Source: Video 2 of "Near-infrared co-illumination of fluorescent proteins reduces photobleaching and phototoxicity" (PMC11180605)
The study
The authors add near-infrared light to the visible light that excites fluorescent proteins, and test what this does to photobleaching and to the health of the illuminated cells, in purified protein, mammalian cells and bacteria.

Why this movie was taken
It is the test on replisome imaging in fast-growing bacteria. Live E. coli MG1655 carry a YPet-DnaN fusion (YPet, a yellow fluorescent protein, on the β-subunit of DNA polymerase); bright spots mark replisomes. Cells grow in LB medium at 37 °C (about 22 min doubling time) in a 'mother machine' microfluidic chip; the vertical columns are cells in its channels. Wide-field fluorescence, shown in grey. Top panel: 517 nm excitation alone. Bottom panel: 517 nm plus 885 nm. Three focal planes 350 nm apart were taken every minute with 300 ms exposure; which plane or projection is shown is not stated. The printed clock runs from 0 to 29 min over 30 frames. Scale bar 5 µm.

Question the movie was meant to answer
How do the fluorescence and the visibility of the replisome spots compare over time between the two illumination conditions?

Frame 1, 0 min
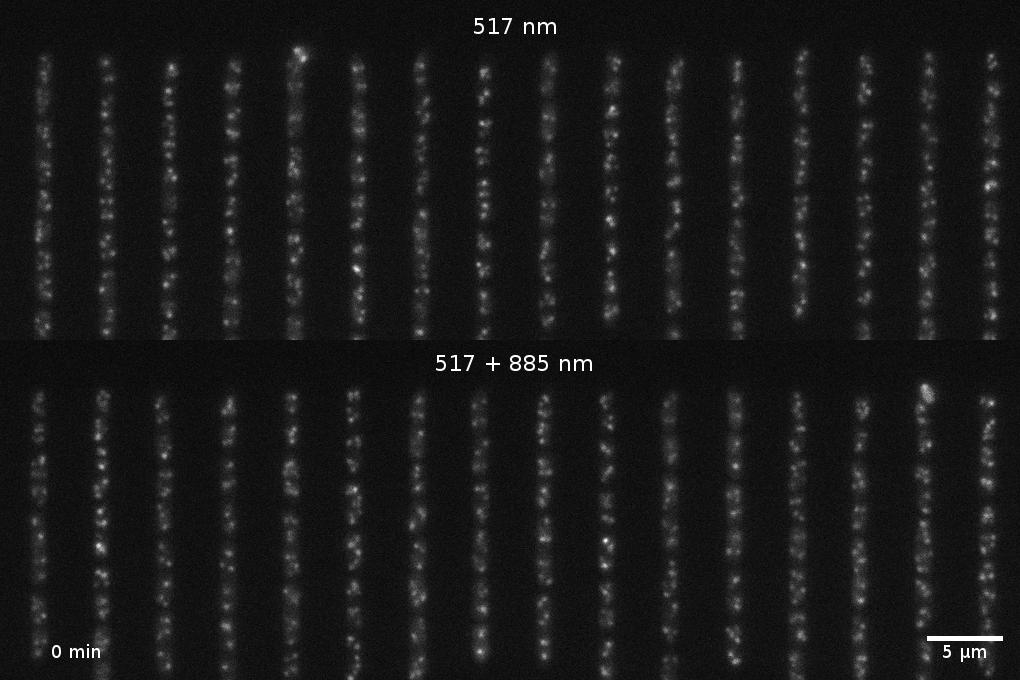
Files of E. coli are replicating their chromosomes inside narrow channels, where fresh LB keeps them dividing and surplus daughters are pushed out of the open end. YPet-DnaN labels the β clamp, a ring that encircles DNA and tethers the polymerase. Forks use a new clamp for each Okazaki fragment, and in earlier work clamps linger on DNA behind the fork, so each replisome gathers many YPet copies into a spot above a haze of unbound clamps. Copying the chromosome takes longer than the 22 min doubling time, so rounds overlap and each cell should carry several forks.

The frame fits this: both populations show closely spaced spots, some paired side by side, over fainter cytoplasmic signal. Neighbouring forks can merge into one spot, so spots do not count forks exactly. Darker gaps probably mark cell boundaries or DNA-poor regions.

Each exposure can destroy YPet, while synthesis and maturation replace it and growth dilutes it. The test is whether 885 nm light shifts that balance, perhaps by emptying a long-lived dark state from which YPet bleaches. For now, spot brightness and contrast look similar with and without it, giving a matched baseline; fading spots later need not mean that replication has stopped.

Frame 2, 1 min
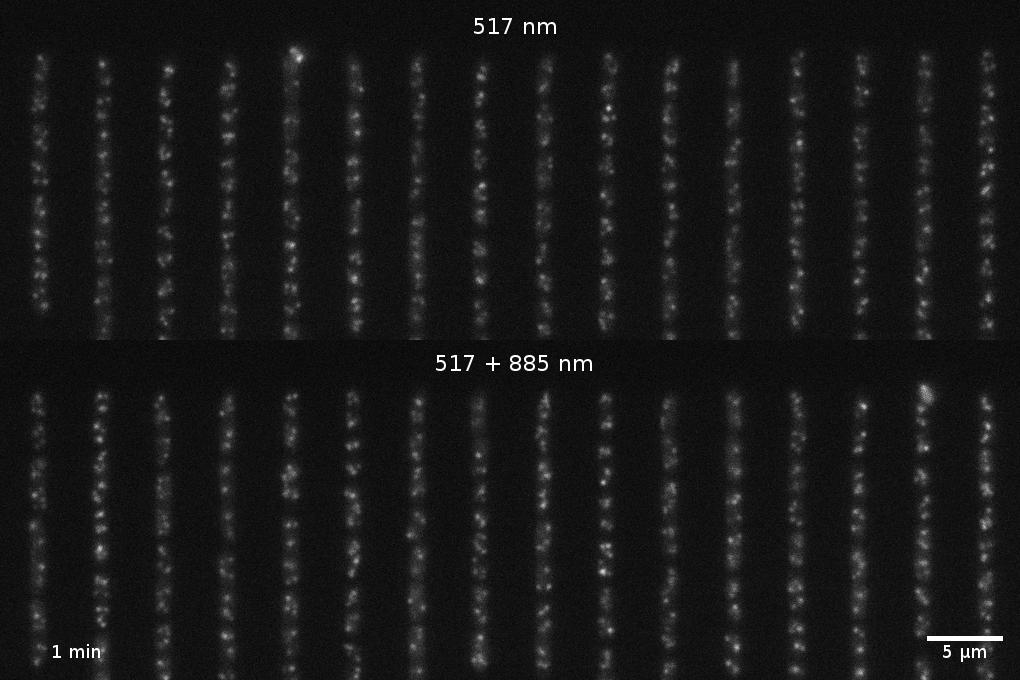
Both populations keep growing and replicating, but YPet is already being lost faster under 517 nm alone. Signal there falls by 12–19% in every file within this minute, against 1–7% in files that also receive 885 nm. Spots and haze drop together, whereas defocus would mainly spread spots into haze, so bleaching is the likelier cause.

At a 22 min doubling time cells should lengthen by about 3% per minute. Where the outermost cell is visible, several files in both panels extend toward the open end by roughly that amount, about half a micrometre. In the first channel under 517 nm alone the file is instead shorter, so its outermost cell or cells have probably been pushed out and washed away.

Replisome spots persist in both panels, but pairs shift, merge or separate within cells. Forks probably jostle with the nucleoid and move in and out of focus; at a typical rate near 1 kb per second, each would copy only about 60 kb between frames, too little to reorganise the chromosome. The brightest spot under 517 nm alone has dimmed, but one spot could change by motion, focus or clamp turnover.

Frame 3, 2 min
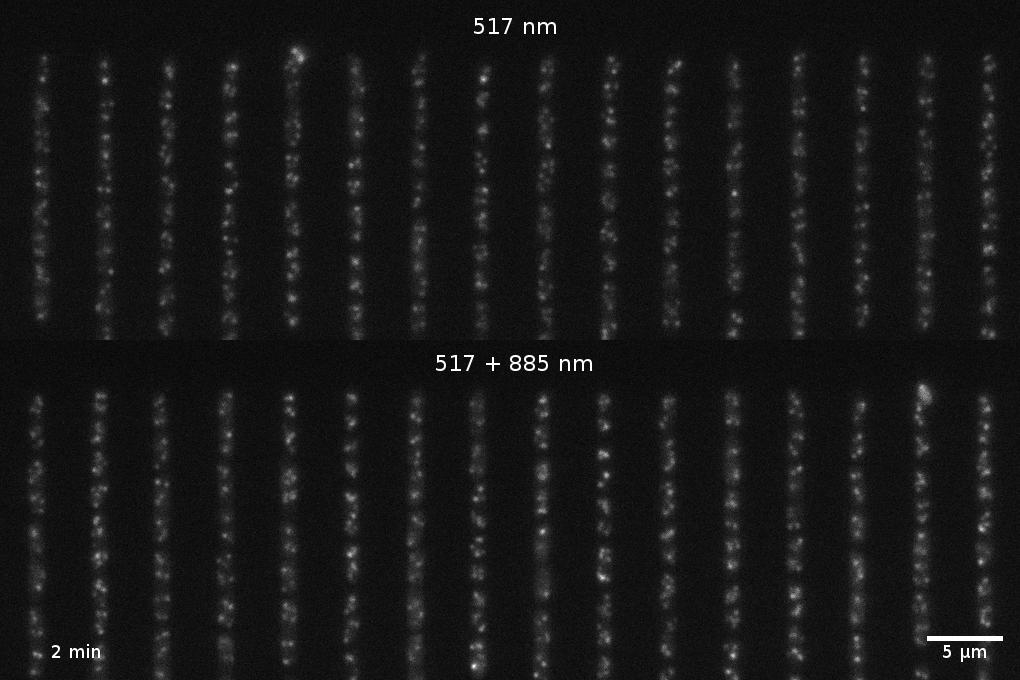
Growth is carrying the replisomes along with their cells. In one file under combined light, the spot pattern is recognisable from the previous minute: spots near the closed end barely move, while a bright one about 8 µm down shifts roughly a quarter of a micrometre toward the open end. That is what 3% elongation of every cell above it would produce. Most other spot groups in both populations can be matched to the previous minute in the same way, so replisomes, or clusters of them, stay together for at least a minute even as spots within a group shift.

Several files under 517 nm alone have shortened at the open end, so outer cells have probably been expelled, and neither population shows a clear growth defect.

Bleaching is now outpacing YPet replacement under 517 nm alone: about a quarter of the starting signal is gone, in every file, against about 7% with 885 nm. Focus or cell-to-cell variation cannot easily explain a loss so uniform, in which spots and haze fade in step. Replication foci remain distinct in both.

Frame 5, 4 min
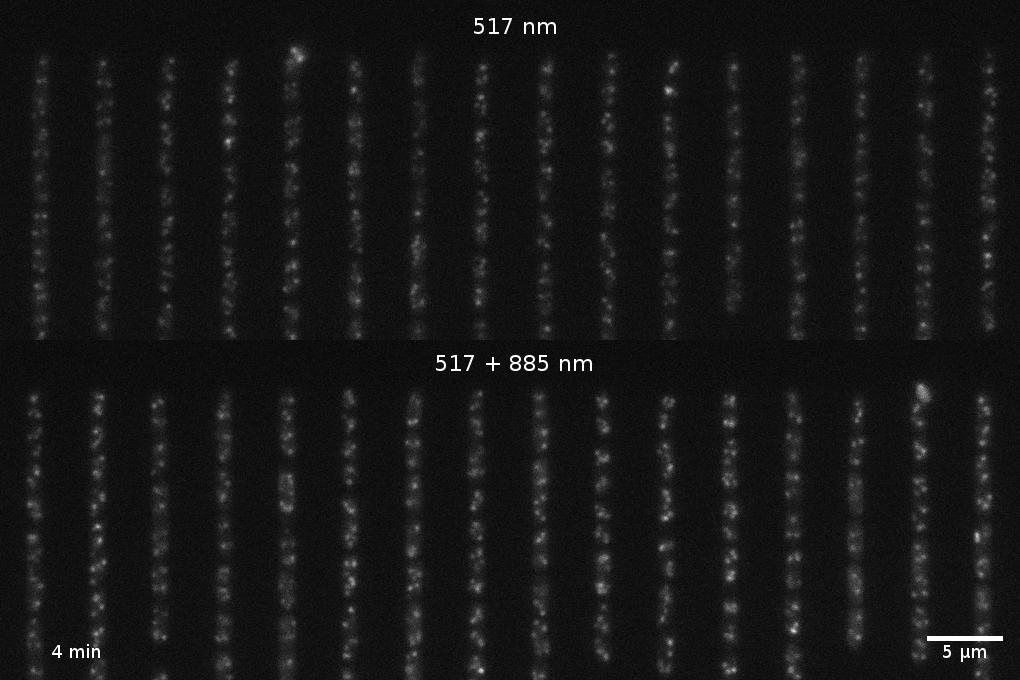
YPet keeps being lost faster than the cells replace it under 517 nm alone, and the gap between the conditions has widened. Replisome spots and the haze of unbound clamps have both faded in all those files, to about 60% of their starting signal, while cells that also receive 885 nm keep nearly 90%. Defocus would blur spots into haze, but here spots stay compact as both dim. Dilution by growth is a poor explanation, because it should act on both populations. A few spots under 517 nm alone are still bright, so loss is incomplete.

Growth continues in both. The first file under 517 nm alone has lengthened by about the 6% expected in two minutes; in another, a cell already separated by a dark gap has been pushed out and the cell behind it has advanced. The fading spots are therefore best read as fewer fluorescent YPet molecules per clamp cluster, not fewer working forks. Some cells under combined light look more diffuse, probably from forks moving out of focus or clamps redistributing.

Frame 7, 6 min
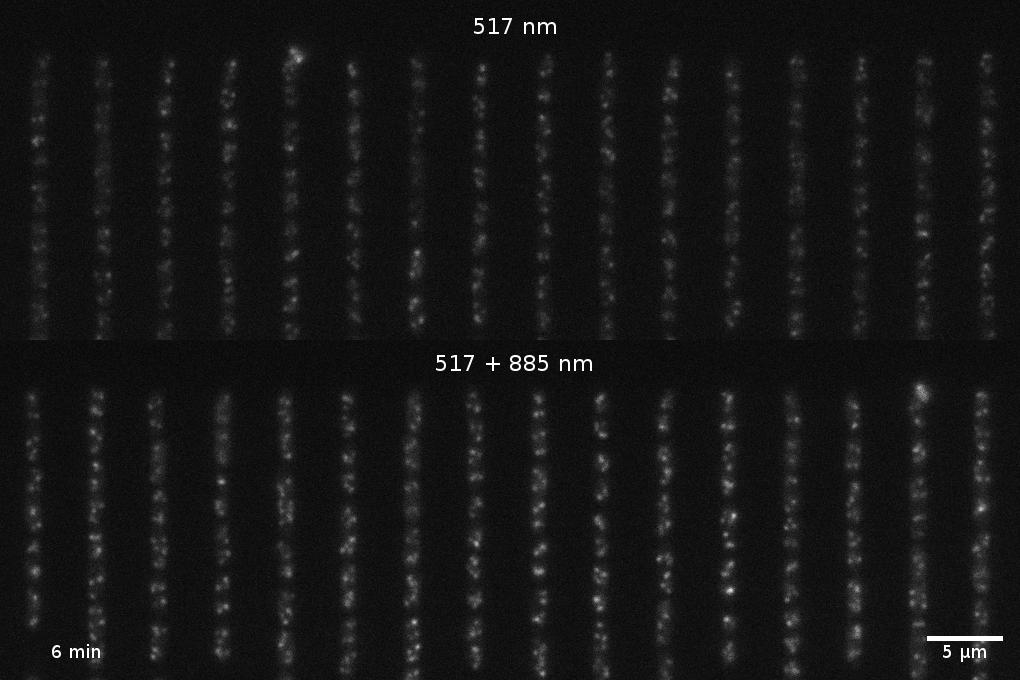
Bleaching keeps outrunning YPet replacement under 517 nm alone, where about half the starting signal is now gone, while cells also receiving 885 nm hold about 85%. Under 517 nm alone, replisome spots are dimmer again but fade in step with the haze, so they stand out from it by the same proportion as at the start. A few stretches look diffuse, yet nearly all files still hold compact, often paired spots, so clamps remain clustered at forks.

Growth does not explain the gap. One file in each condition with its outer end in view lengthens by about 1 µm, close to the 6–7% expected in two minutes. The first file under combined light instead shortens as outer cells are expelled. No growth cost of either illumination is visible yet.

In a file under combined light that looked diffuse at 4 min, distinct spots have returned. Bleaching cannot reverse this way, and new YPet would probably not mature into clusters so fast, so forks most likely moved back into focus or separated. Single spots therefore remain poor measures of bleaching; the population-wide decline is the stronger evidence.

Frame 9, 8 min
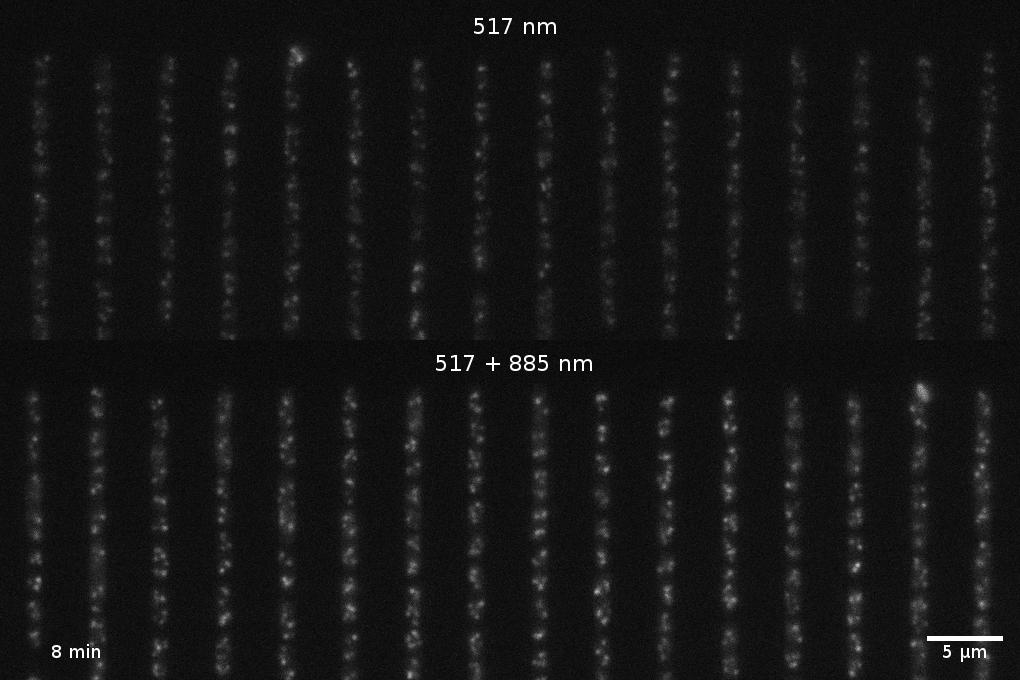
Under 517 nm alone, fluorescent YPet is down to a little over 40% of its start, but its decline is slowing: the cells lose about 7% of the starting signal in these two minutes, against about 10% in the two before. A slowing fits basic turnover, because bleaching removes fewer molecules as the bright pool shrinks, while growing cells keep making new YPet-DnaN. If so, brightness should approach a low plateau rather than zero. Weak paired spots still stand out in many of these cells, so clamps remain clustered.

Cells also receiving 885 nm keep clearer, brighter replisome spots in nearly every file. Some of their brightest spots have faded, so 885 nm probably slows YPet loss rather than abolishing it, though focus and clamp exchange could also contribute.

Growth continues despite the bleaching. Under 517 nm alone, a bright group of replisomes about 13 µm from the closed end is carried outward by about 1 µm, close to expectation. A gap opens behind the outermost cells in one file, and other files shorten as outer cells are apparently expelled.

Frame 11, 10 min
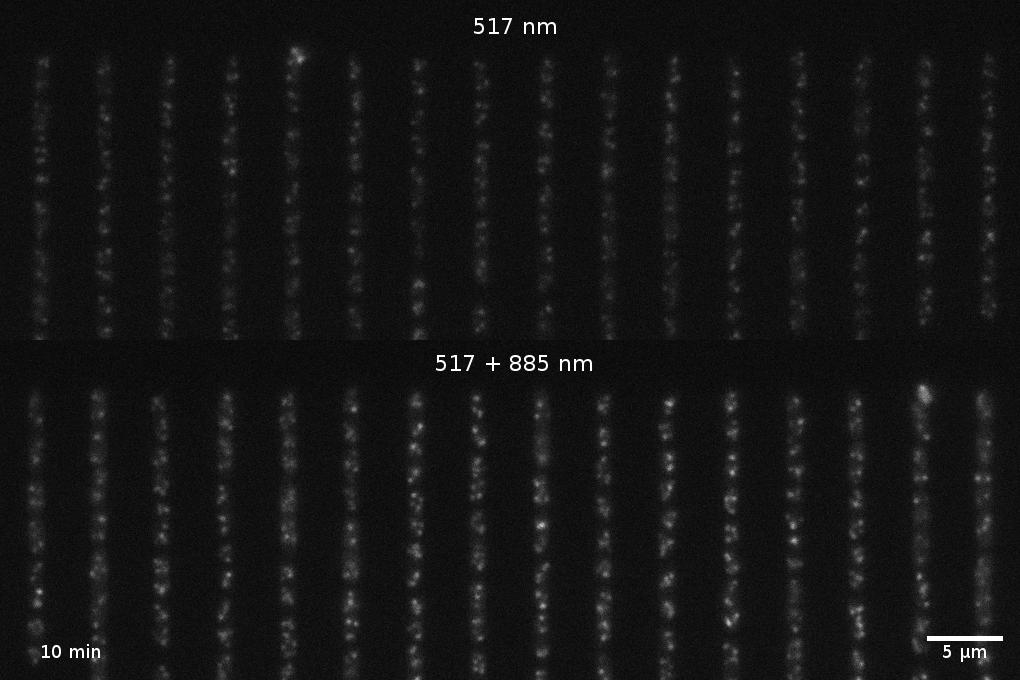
Under 517 nm alone, fluorescent YPet falls only slightly over these two minutes, to about 40% of its start, which supports the approach to a low plateau suggested at 8 min. Bleaching and replacement by newly matured YPet-DnaN are probably nearing balance. Faint spots remain in nearly all of these files and stand out from the haze by the same proportion as at the start, so forks still hold clamps; what has shrunk is the signal from each cluster. Cells also receiving 885 nm keep about 80% of their signal and spots bright enough to separate in most files.

One combined-light file is an exception: several of its cells turn diffuse while keeping much of their signal. That pattern fits forks leaving focus or clamps spreading out better than bleaching. Elsewhere a replisome cluster brightens, probably as neighbouring forks converge or enter focus.

Growth continues in both populations. Under 517 nm alone, the bright group far from the closed end moves outward by about another 1 µm, near expectation, while two neighbouring files shorten, probably by expelling outer cells. Bleaching has therefore cost visibility without an evident slowing of growth.

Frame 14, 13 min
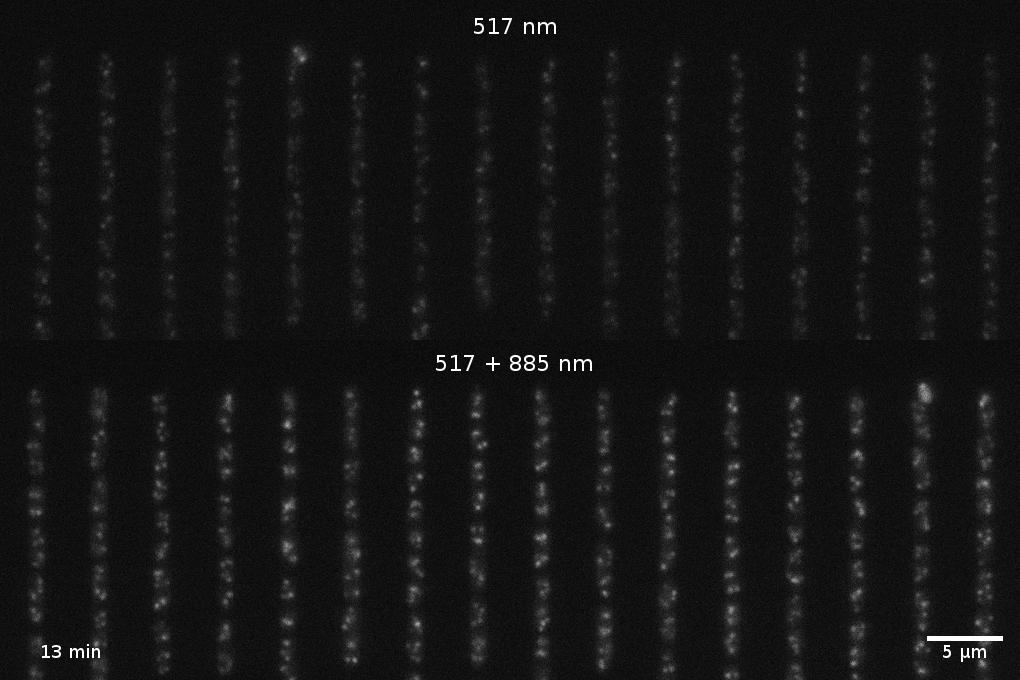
Under 517 nm alone, fluorescent YPet keeps slipping but only slowly, to about a third of its start, so the cells are near, though perhaps not yet at, the low plateau. Weak spots remain in all of these files at nearly their starting density; the few hazy stretches resemble those under combined light and do not show that clamps have left the forks. Cells also receiving 885 nm lose little overall, although several of their brightest single spots are gone, through bleaching, focus or fork movement.

A combined-light file that was diffuse at 10 min has regained compact replisome clusters separated by dark gaps, within about two minutes. This supports forks refocusing or regrouping, perhaps as sister chromosomes separate, over bleaching.

Growth matches in both populations. Under 517 nm alone, the bright group far from the closed end moves outward about 1.4 µm; under combined light, one file lengthens by about 1.7 µm. Both are close to the 10% expected in three minutes. Several dim files have also shortened, probably by expelling outer cells. YPet loss therefore still comes without a visible growth penalty.

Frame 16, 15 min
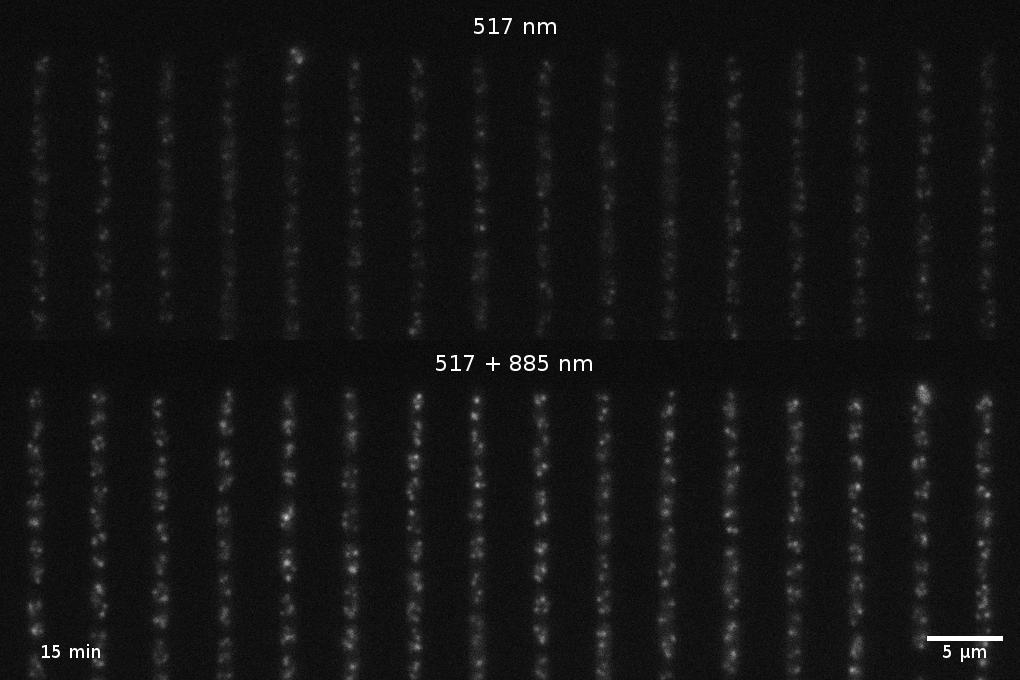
The YPet pool under 517 nm alone is still edging down. Weak clusters persist throughout these files and fade in proportion to the haze, so fewer bright molecules, not fewer clamps at forks, explain their faintness. Cells also receiving 885 nm lose little overall and keep separable replisome spots in nearly every file.

Replisomes under combined light are rearranging more than they are fading. About 8.4 µm from the closed end of one file, neighbouring spots draw into one compact cluster that brightens by about a third while the signal around it does not rise, all while being carried outward. Forks probably converge or enter focus there. In the next file, a diffuse region resolves into bright spots, again too quickly for new YPet to be the likely cause.

Growth under 517 nm alone remains near the expected 6–7%, as one file with its outer end in view lengthens by a little over 1 µm. At least one file in each condition shortens, probably by expelling outer cells. The YPet difference therefore still reflects bleaching better than stalled growth or lost replisomes.

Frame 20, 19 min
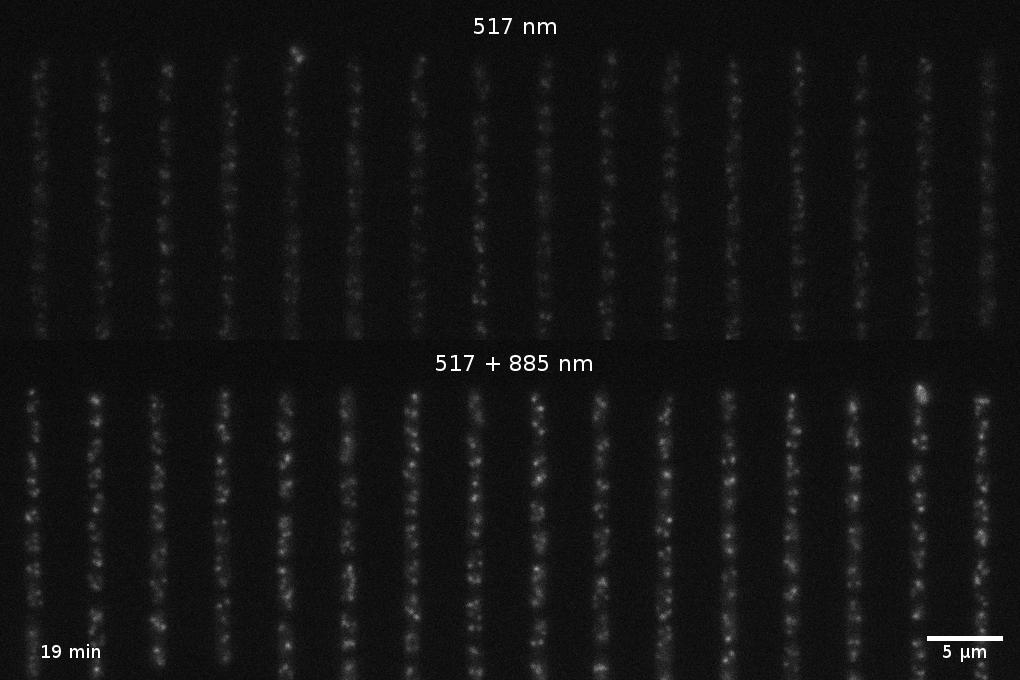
Nineteen minutes is almost one doubling, so the cells have grown about 1.8-fold and, at steady state, nearly half of their YPet-DnaN should be new. Even so, synthesis under 517 nm alone only holds the signal near its low plateau: it slips by about a tenth in four minutes, to just under 30% of its start. Weak spots, some paired, survive in every file and still stand out from the haze much as at the start. Clamps therefore still gather at forks.

Cells also receiving 885 nm dim modestly, to a little over 70% of their start, but keep separable spots in most files. The compact replisome cluster seen at 15 min is carried outward by about 1 µm, near the expected 13%, and loosens into several dimmer spots along its cell. A second cluster farther out does the same. Its brightest spots lose about half their intensity while the surrounding signal falls far less, so forks or sister replisomes probably moved apart or left focus, with bleaching adding a little.

Files with visible outer ends lengthen toward or past the edge of view in both conditions, while others shorten, probably by expelling cells. Neither population shows a clear growth defect.

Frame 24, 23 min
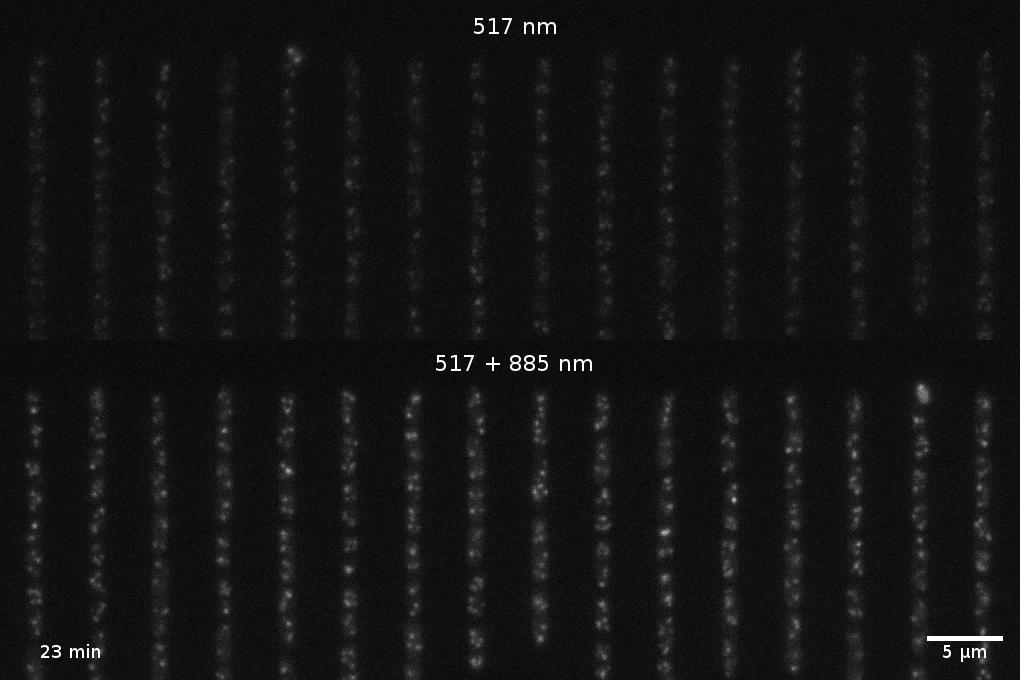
Both populations have now passed one doubling, so replisomes must have multiplied as well as persisted. At 1 kb per second a fork copies about 1.4 Mb in 23 min, over half a chromosome arm, so many early forks should have finished. Yet cells also receiving 885 nm remain as densely dotted as at the start, implying that new rounds have begun at a normal pace. Under 517 nm alone, YPet stays near its low plateau, but its faint spots are still about 90% as numerous per file length as at the start. Dimming alone would hide about that many, so replication probably keeps pace there too.

Combined-light replisomes still change quickly: about 9 µm from one closed end, a spot already in place brightens over two minutes into the most intense in view as growth carries it outward, probably as neighbouring forks converge or enter focus. In a nearby file, a multi-spot group stays together for two minutes while growth carries it outward.

Some files in each condition lengthen past the view and others shorten, probably by expelling cells, so growth still looks similar.

